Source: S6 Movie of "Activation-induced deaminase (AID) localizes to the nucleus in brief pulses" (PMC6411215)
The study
The authors use time-lapse imaging of single living human cells to study where activation-induced deaminase (AID), an enzyme that deaminates C in DNA, is located in the cell over time. They compare fluorescently tagged normal AID with mutant forms, in fibroblast-like lines and in B cells.

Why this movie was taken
It shows HT1080 cells (human fibrosarcoma line, attached to a glass-bottom dish) transfected with AID-H56A-mCherry. The H56A mutation alters a conserved histidine in the active site that is essential for deaminase activity. Cells are proliferating in asynchronous culture, with no drug treatment mentioned. Single panel, one channel: red is the mCherry tag, so it reports where the mutant AID is and how much there is; there is no separate marker for the nucleus or cell outline. DeltaVision microscope, 37°C, 5% CO2. One frame every 10 min for 24 hr (1440 min). No clock is printed. Scale bar 90 µm.

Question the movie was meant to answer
How is catalytically inactive AID distributed between nucleus and cytoplasm in individual cells, and does this distribution change over time?

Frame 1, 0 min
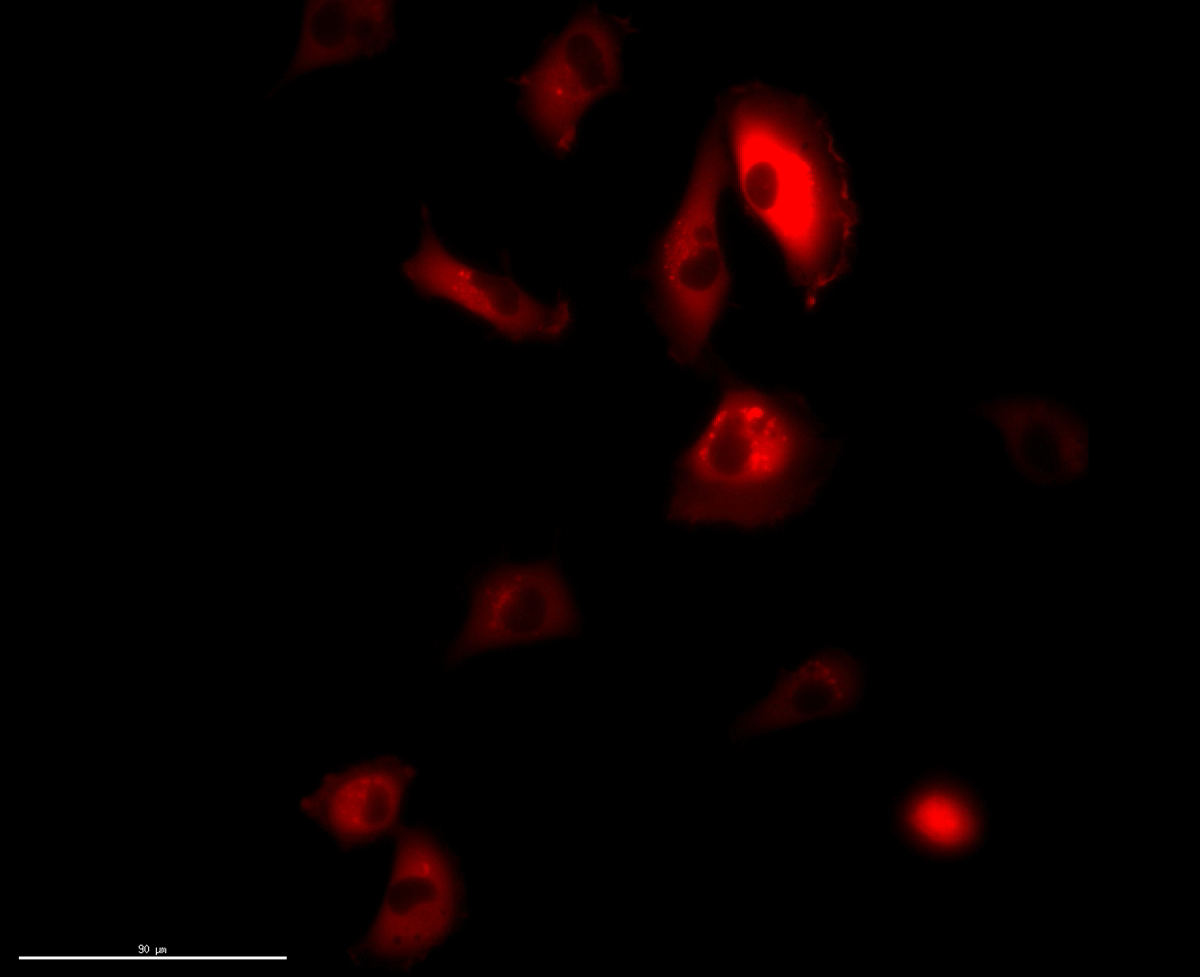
HT1080 fibrosarcoma cells carry AID-H56A-mCherry, a deaminase whose active site lacks a histidine needed for catalysis. In other work, AID shuttles: it is imported into the nucleus, exported by CRM1 through a C-terminal export signal, and held back by cytoplasmic retention, while nuclear AID is degraded faster. The steady state is therefore mostly cytoplasmic, limiting the genome's exposure to C deamination. This movie asks whether an enzyme that cannot deaminate still follows that traffic, and whether its distribution shifts over 24 hours as unsynchronised cells cycle.

At the start, every clearly resolved spread cell keeps the mutant protein mainly in its cytoplasm, with the nucleus standing out as a dimmer oval. This holds from faint cells to the very bright one with a ruffled edge, so exclusion does not seem to depend on expression level, which varies widely, as expected after transfection. Nuclei are not empty, but some of their signal may be out-of-focus cytoplasm.

Several cells also concentrate the tag in puncta beside the nucleus, possibly lysosomes, where mCherry resists proteolysis, or aggregates. One compact, rounded cell shows no nuclear shadow; it could be mitotic, with its envelope open, or detaching or dying. Later frames should tell.

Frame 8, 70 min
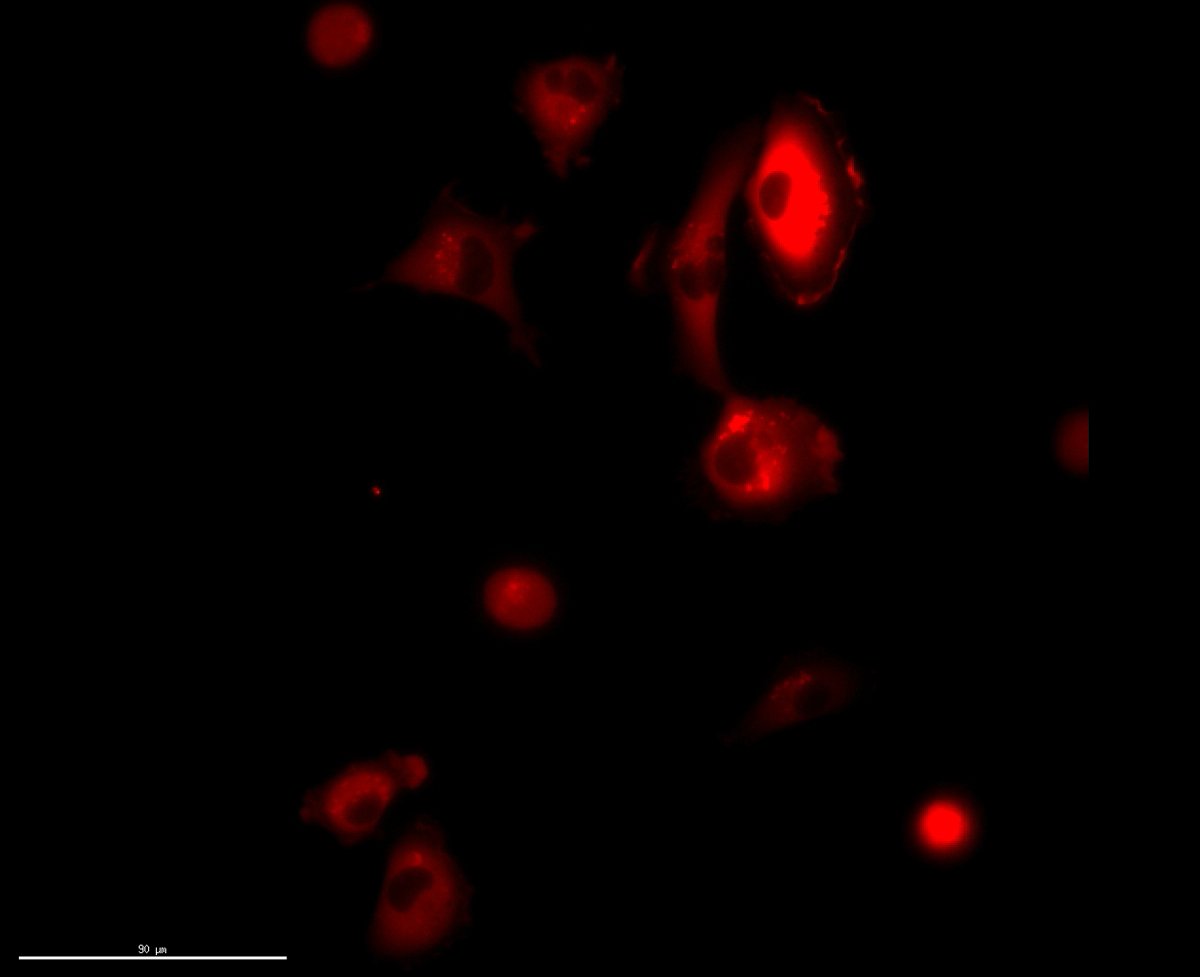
Three cells have rounded up, probably entering mitosis, and in each the mutant AID no longer outlines a nucleus. The cell in the open area below the central cluster contracts from 50 min, yet still shows a dim nucleus when it is already compact at 60; the cells at the top and right edges do too. By 70 min all three shadows are gone. Loss within one 10-min interval, after the cells had already thickened, fits envelope breakdown, with the excluded protein mixing through the cell and no import needed. Daughters are still needed as proof.

One spread cell near the top behaves differently. Its nuclear signal roughly doubles between 20 and 30 min to match the nearby cytoplasm, stays high at 40 and is dim again by 60. The cell neither rounds nor gains tag, and its area is unchanged at 30 min, so brief nuclear entry is likelier than thicker cytoplasm. A burst of import could do this, or a short tear in the nuclear envelope, which HT1080 cells suffer in interphase and repair (PMC8657813).

The compact cell has stayed round for 70 min, making arrest or death more likely than ordinary mitosis. Other spread cells keep their nuclei dim.

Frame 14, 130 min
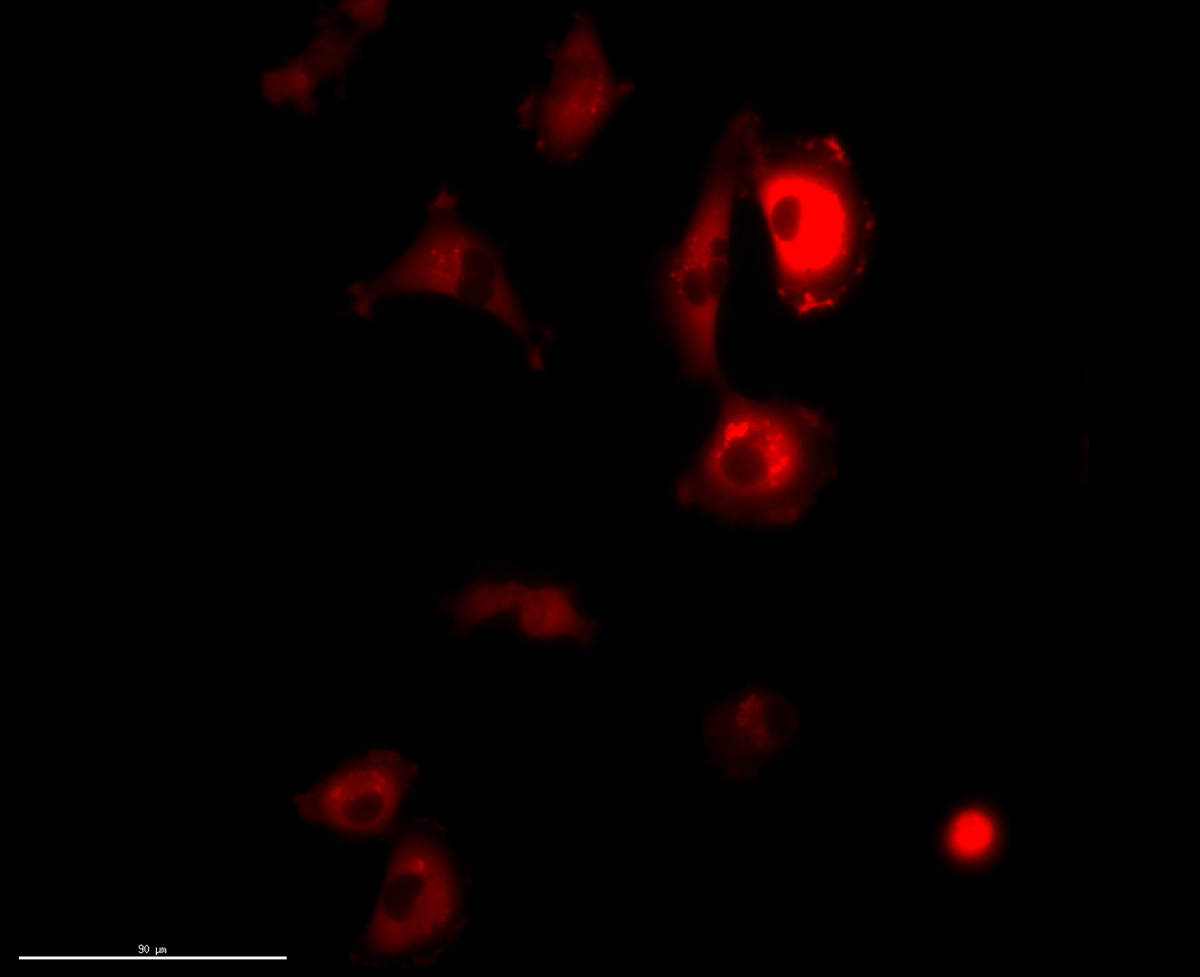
The rounded cell below the central cluster has divided, confirming mitosis and showing that cells carrying the inactive AID can complete it. It was a sphere without a nuclear shadow from 70 through 100 min, then two touching daughters at 110, so it was round for roughly 40 min. The daughters are already respreading, probably rebuilding adhesions as cortical tension falls. The cell at the top edge rounds out of its sphere later, from 120 min, into two lobes that are probably daughters, while the right-edge cell leaves view with its fate unknown.

Neither new daughter yet shows a clear dim nucleus. AID mixed in during open mitosis may still await export from the re-formed nuclei, but thick cytoplasm could hide the same shadow. The spread cell near the top again loses its nuclear shadow between 120 and 130 min without rounding and with its total signal unchanged. A second brief nuclear entry in the same cell is possible, although it has narrowed slightly, so some thickening may contribute.

Most other spread cells still exclude the protein. The compact cell remains round and undivided after 130 min, favouring arrest or death.

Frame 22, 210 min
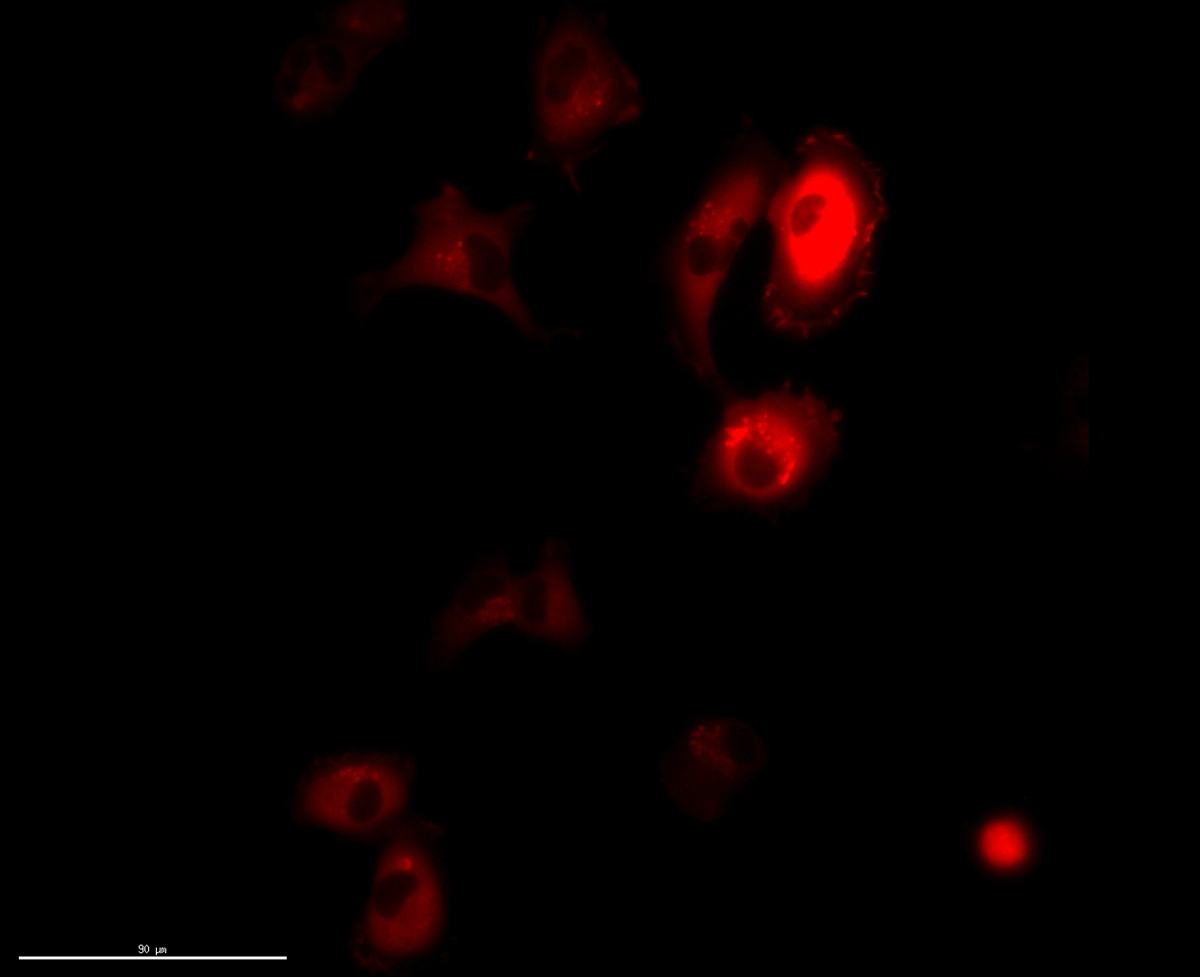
The mutant AID is excluded again from the nuclei of the newly divided cells. In the pair below the central cluster, a dim nucleus emerges in one daughter by 140 min and in both by about 160, some 30-50 min after they separated, and the shadows persist at 210 as the cells flatten. One top-edge daughter shows two sharp dim ovals by 150, about 30 min after its split, perhaps a lobed or double nucleus. Deaminase activity is therefore not needed to restore exclusion. CRM1 export and cytoplasmic retention probably contribute, but the envelope may also have closed tightly around chromatin and shut most AID out, and thinning cytoplasm makes any shadow easier to see.

The spread cell near the top regains its shadow over 140-160 min without dividing, as it did after its first loss. Entry followed by re-export, with envelope repair if it had torn, would explain both episodes.

In the brightest cell the nuclear shadow becomes notched, probably by a fold or overlying cytoplasm, but stays dim. The compact cell drifts yet stays round and undivided, further favouring arrest or death.

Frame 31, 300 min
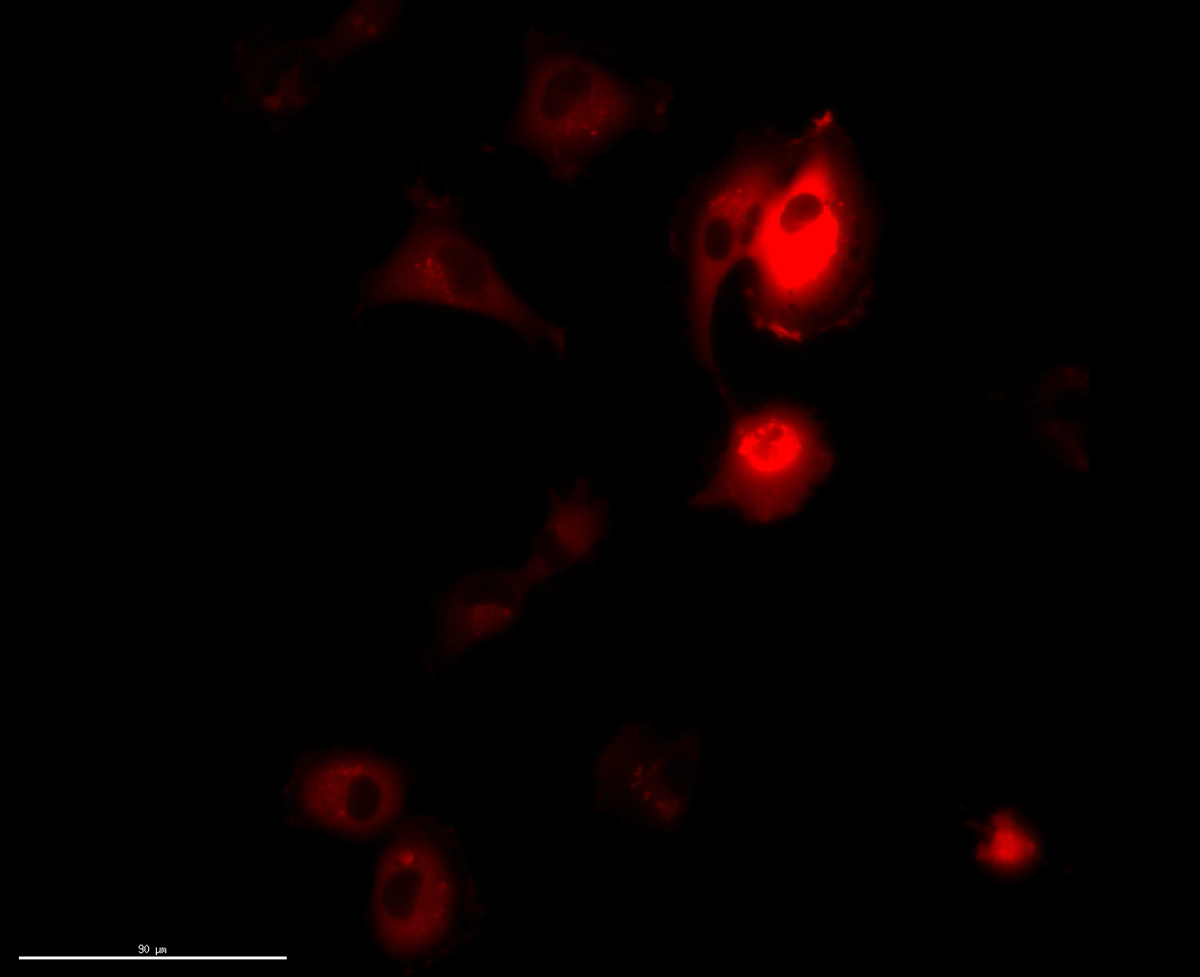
The mutant AID stays mainly cytoplasmic in most interphase cells, but the left cell shows a brief nuclear rise. Between 230 and 240 min its nuclear signal nearly doubles while its area and total tag barely change; it then falls back by about 280. Import or a short envelope tear, followed by re-export, explains this abrupt rise and slower decline better than a change in thickness. In the brightest cell the notched shadow becomes a nearly complete oval by 300, supporting a fold or overlying cytoplasm as the cause of the notch.

The daughters below the central cluster crawl apart from about 240 min but remain joined by a thin strand at 300. It could be an unsevered intercytoplasmic bridge or just a trailing process. The upper daughter contracts, its dim nucleus pushed toward the strand but still clear.

The cell rich in puncta gathers them tightly around its nucleus, hiding most of the shadow by 300 min while a thin lamella spreads to one side. Puncta and thick cytoplasm over the nucleus could explain this, though entry is not excluded.

The compact cell, round until about 260 min, becomes lumpy and irregular by 300. This could be death-associated blebbing or the start of respreading, so the earlier lean toward arrest or death remains unproven.

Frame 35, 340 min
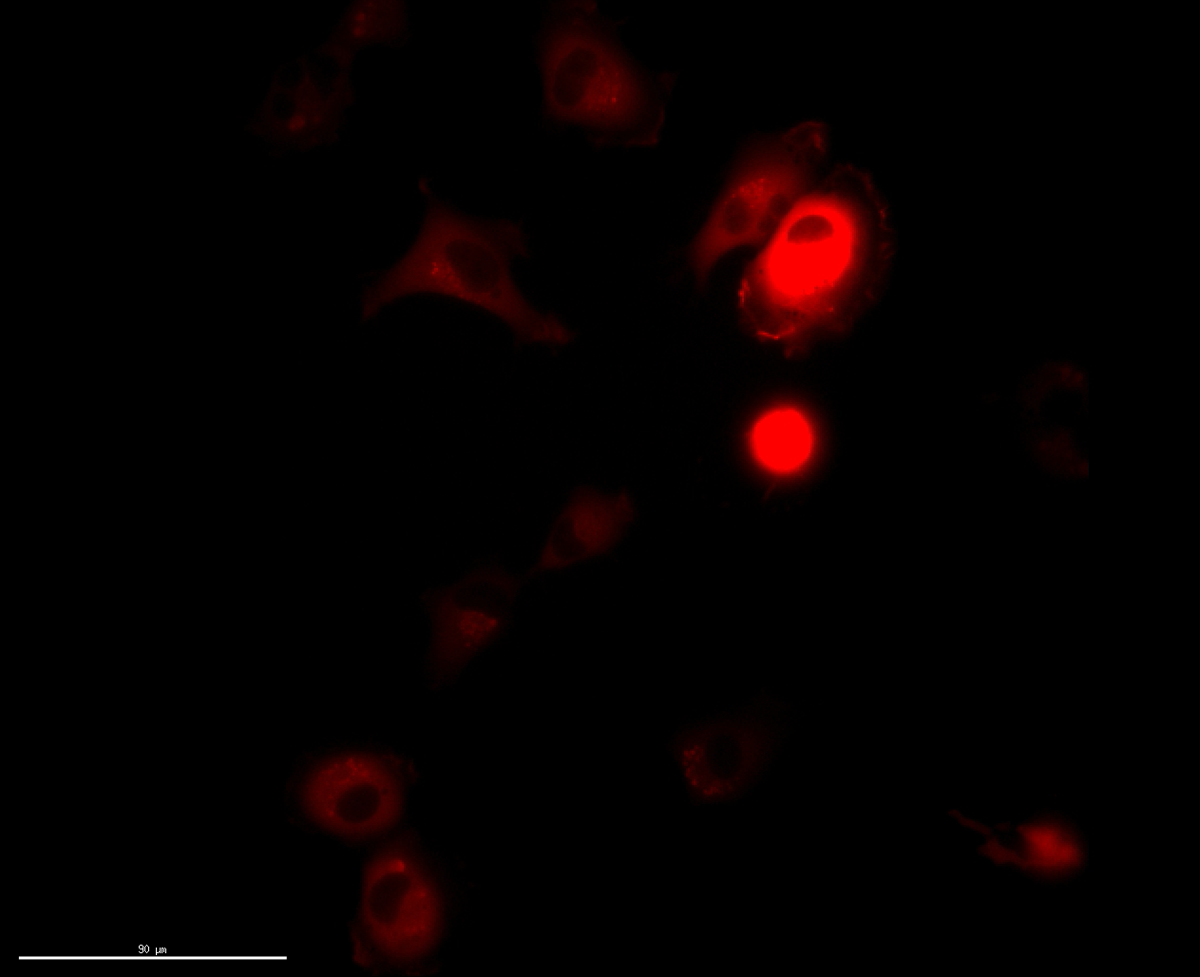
The puncta-rich cell is rounding up, probably to enter mitosis. It draws in its lamella by 310 min, loses its last patchy nuclear shadow by 320, and is a smooth sphere at 330-340 with fine processes below it, probably retraction fibres. The tight gathering of puncta around the nucleus at 300 min now looks like the start of this rounding. If the envelope has opened, mutant AID is mixing with the nuclear contents, but the signal is too saturated to show this, and only daughters would prove division. Its neighbour's long tail, which reached toward it, has retracted.

The compact cell puts out projections from 310 min and by 340 has a long, branched process with a bulky body. Sustained extension favours respreading over blebbing, so my earlier lean toward death now looks doubtful.

The faint cell below the daughter pair shows a clearer nuclear shadow as it moves, and the brightest cell keeps its own, so interphase exclusion of the inactive enzyme continues.

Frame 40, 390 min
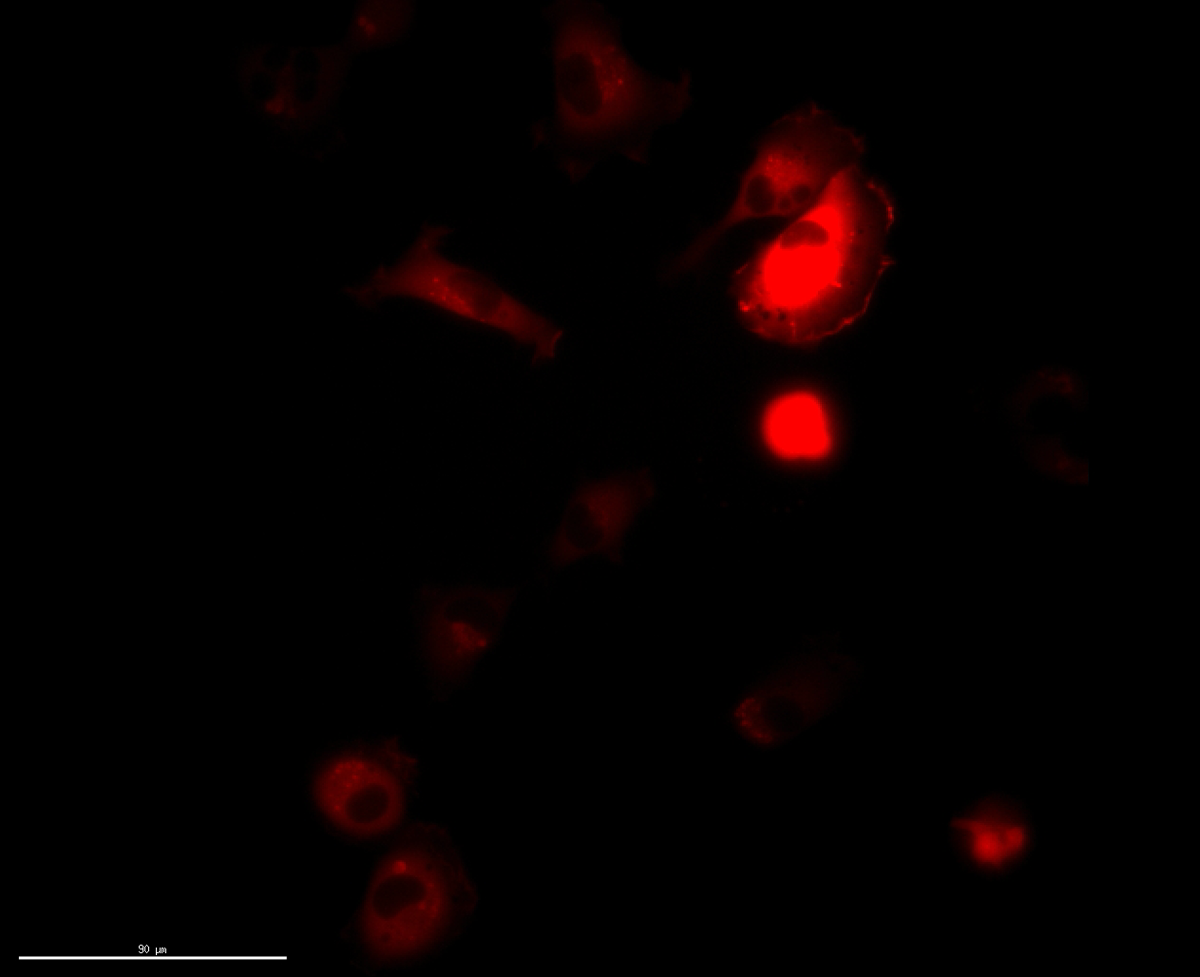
The puncta-rich cell has lost its smooth sphere without producing recognisable daughters. It bulges at 350 min, becomes a teardrop at 360, an oval at 370 and lobed by 380-390, so its outline changes from frame to frame. Unstable cortical contractility could explain this, through vigorous blebbing in a disturbed mitosis or early apoptosis, but overlapping daughters remain possible because saturation hides any furrow. The location of its mutant AID cannot be read.

The compact cell withdraws most of its long process by 380-390 min and is a lumpy mass again. The respreading I favoured was not sustained, leaving failing adhesion or death open.

The daughters below the central cluster no longer show a clear connecting strand, and both keep dim nuclei. Exclusion also persists in the brightest cell and its neighbour, where smaller dim ovals beside the nucleus could be vacuoles or extra nuclear lobes. The left cell narrows into a spindle while crawling, with a fainter shadow but no clear nuclear accumulation; here the cell really is narrower, so thickness could be the cause.

